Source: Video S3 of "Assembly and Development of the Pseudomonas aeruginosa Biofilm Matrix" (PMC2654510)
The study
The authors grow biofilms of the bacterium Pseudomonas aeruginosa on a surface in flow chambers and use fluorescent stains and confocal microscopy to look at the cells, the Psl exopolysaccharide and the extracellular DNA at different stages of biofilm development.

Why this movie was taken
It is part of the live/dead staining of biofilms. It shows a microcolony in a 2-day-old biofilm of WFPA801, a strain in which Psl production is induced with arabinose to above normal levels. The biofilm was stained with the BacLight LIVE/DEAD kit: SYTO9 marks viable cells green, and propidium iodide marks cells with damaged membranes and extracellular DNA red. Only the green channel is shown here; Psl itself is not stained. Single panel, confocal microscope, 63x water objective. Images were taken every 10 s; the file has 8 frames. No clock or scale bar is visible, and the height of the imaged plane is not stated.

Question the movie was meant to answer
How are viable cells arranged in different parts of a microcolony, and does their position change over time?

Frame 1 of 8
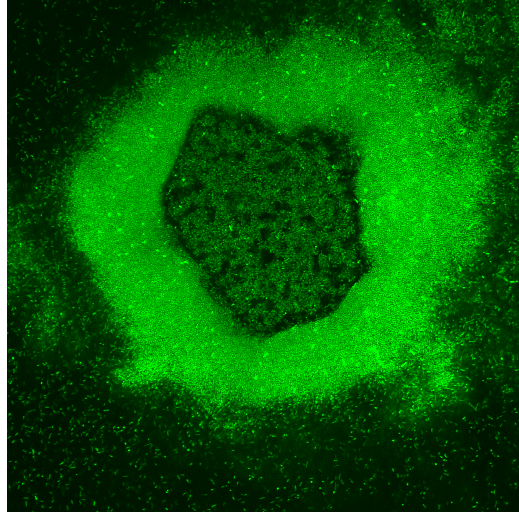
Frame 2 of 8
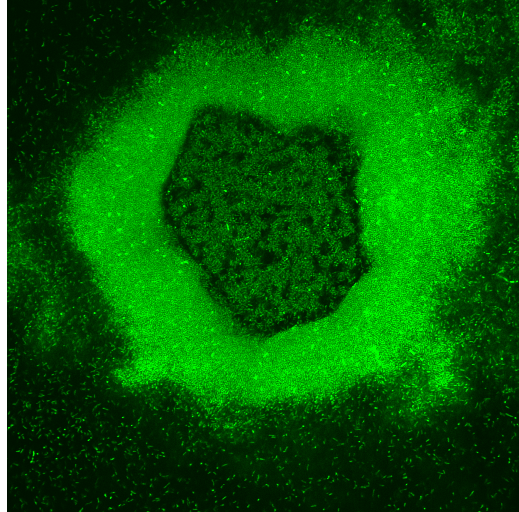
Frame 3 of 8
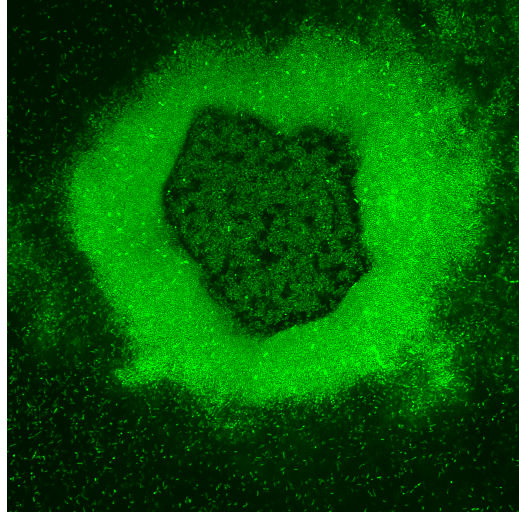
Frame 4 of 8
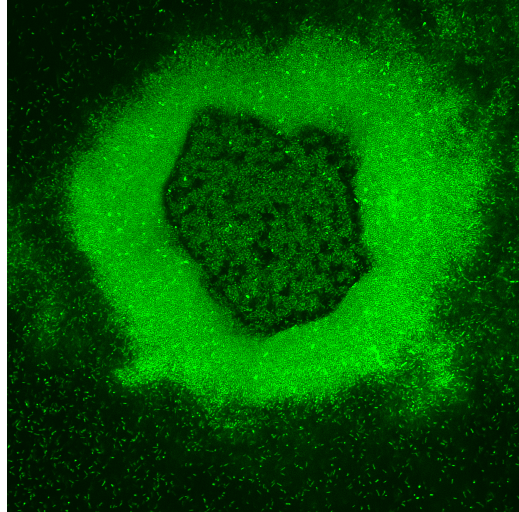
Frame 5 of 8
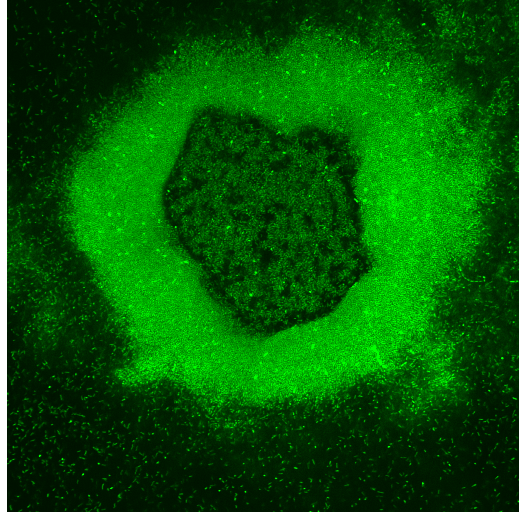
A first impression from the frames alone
A persistent cell-poor strip separates the packed wall from the mobile cells. Seen in frames: a narrow zone darker than the rest of the cavity follows much of the wall's inner face throughout, though mobile cells are present beside it and bright cells occasionally lie in it. Established: motile bacteria often accumulate at surfaces, so depletion next to the wall is the opposite of the simple expectation for swimmers in a chamber. Inference: the strip may hold shed matrix, DNA or dead cells, may be a zone where the matrix has just broken down, or may be a slit left when a weakly cohesive core shrank from the wall.

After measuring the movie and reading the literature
A live-cell-poor rim lines the biofilm cavity
In one hollowing bacterial microcolony, a strip about ten pixels wide along most of the inner wall holds few live-stained cells in all eight frames, but similar fixed dark patches also lie within the cavity, and what fills either of them is not known.

What cannot be tested comes first: this movie has no red channel and no z-stack, so neither the strip's content nor its full shape in this colony is known. The count is one colony in one plane.

Within that limit the strip is real. Frames register to 0.2 px. Green is about 58-62 between 4 and 12 px inside the wall edge and 72-78 beyond 16 px, with a strip/core ratio of 0.67-0.70 in 8 of 8 frames. In 50 of 60 perimeter sectors the signal dips below 0.8 of the local core, against 14 of 60 for the same test 28 px inside; changing the edge threshold gives 46 and 43 of 60. A stricter fixed band gives only 30-33 of 60, so the strip is uneven. It is deepest at right and bottom.

It is not the only dark region. There are 24 other patches, all 24 dark in all 8 frames, 7 of them wholly at least 40 px from the wall. Dark area falls gradually inward from about 35% to 7%. Much of the core's fine texture persists for 70 s, so the cavity is not a freely mixed pool. The strip is best read as the densest end of a gradient of live-cell-poor places; that patches and strip share a cause is inference.

The source paper partly covers this. Its text says dead cells and DNA fill voids and surround swimmers. Both vertical sections of a WFPA801 colony in Figure 6B show a dark dome-shaped band between wall and live core. This supports a true three-dimensional zone over a shadow, although a dome also means a sloping wall. It does not settle the content: that band shows little red at figure resolution, against debris or DNA as filling, while other panels show red in cavities and along part of a border. Debris, unstained gel and empty fluid all remain open. The reader offered several causes without choosing, hence 'cannot tell'.

Video S2 has fewer cells 8-22 px inside the Psl edge than deeper, but on 9-13 cells; Video S1 has no cavity.

Two dispersal papers opened by passages describe central voids and flagellin expression there, not this strip. New here are its measured width, coverage and persistence, and the fixed interior patches. Since the paper already shows and partly describes the zone, interest is low. The authors' red channel for this movie would be the deciding test.

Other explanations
1) Shadow or slope of an overhanging wall (0.15). For: no z-stack of this colony; the published cavity is dome-shaped, so its wall does slope. Against: 7 fixed patches lie at least 40 px from the wall; strip darker where the edge is sharper (Spearman -0.35, p = 0.006), though outline roughness within a sector also softens the edge. The outer side of the colony shows no dark rim, but its geometry differs. 2) Fluid slit left by a shrinking core (0.25). For: follows the outline; little red in the dark band of the vertical sections. Against: does not by itself give interior patches; no core motion followed, 70 s is too short. 3) Swimmers avoiding the wall (0.05). Against: patches are fixed and much core texture persists, correlation 0.58 at 10 s and 0.44 at 70 s; 10-s sampling gives no tracks. 4) Propidium iodide displacing SYTO9 (0.1 as sole cause): untestable without red. 5) Display undershoot (0.03): against, the strip is 8-10 px wide and missing at some edges.

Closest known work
PMC2654510 (opened, the source): same strain and stain; text puts dead cells and DNA around the swimmers and Figure 6B shows a dark band around the live core. Left as new: width, coverage, persistence over 8 frames, and the fixed interior patches. PMC10746223 (opened by passages): central voids mark native dispersion, scored in brightfield; no inner layer in passages read. PMC13584717 (opened by passages): strong flagellin-gene expression at central voids; no cell-poor strip in passages read. PMC8131026 (search opening only): explosive lysis releases DNA.

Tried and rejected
Drift, repeated frames and brightness change. Strip unique to the wall: rejected, 24 fixed patches in the cavity. Strip continuous all round: rejected, 50 of 60 sectors by the generous test, 30-33 of 60 by a fixed band. Exact mobile fraction near the wall: not trusted, since blurred wall light raises correlation there. Video S2 as a firm repeat: not accepted. My earlier reading that dead debris was the likely filling was lowered after the vertical sections showed little red. Eight searches found no paper on such a strip; they match titles and abstracts only.

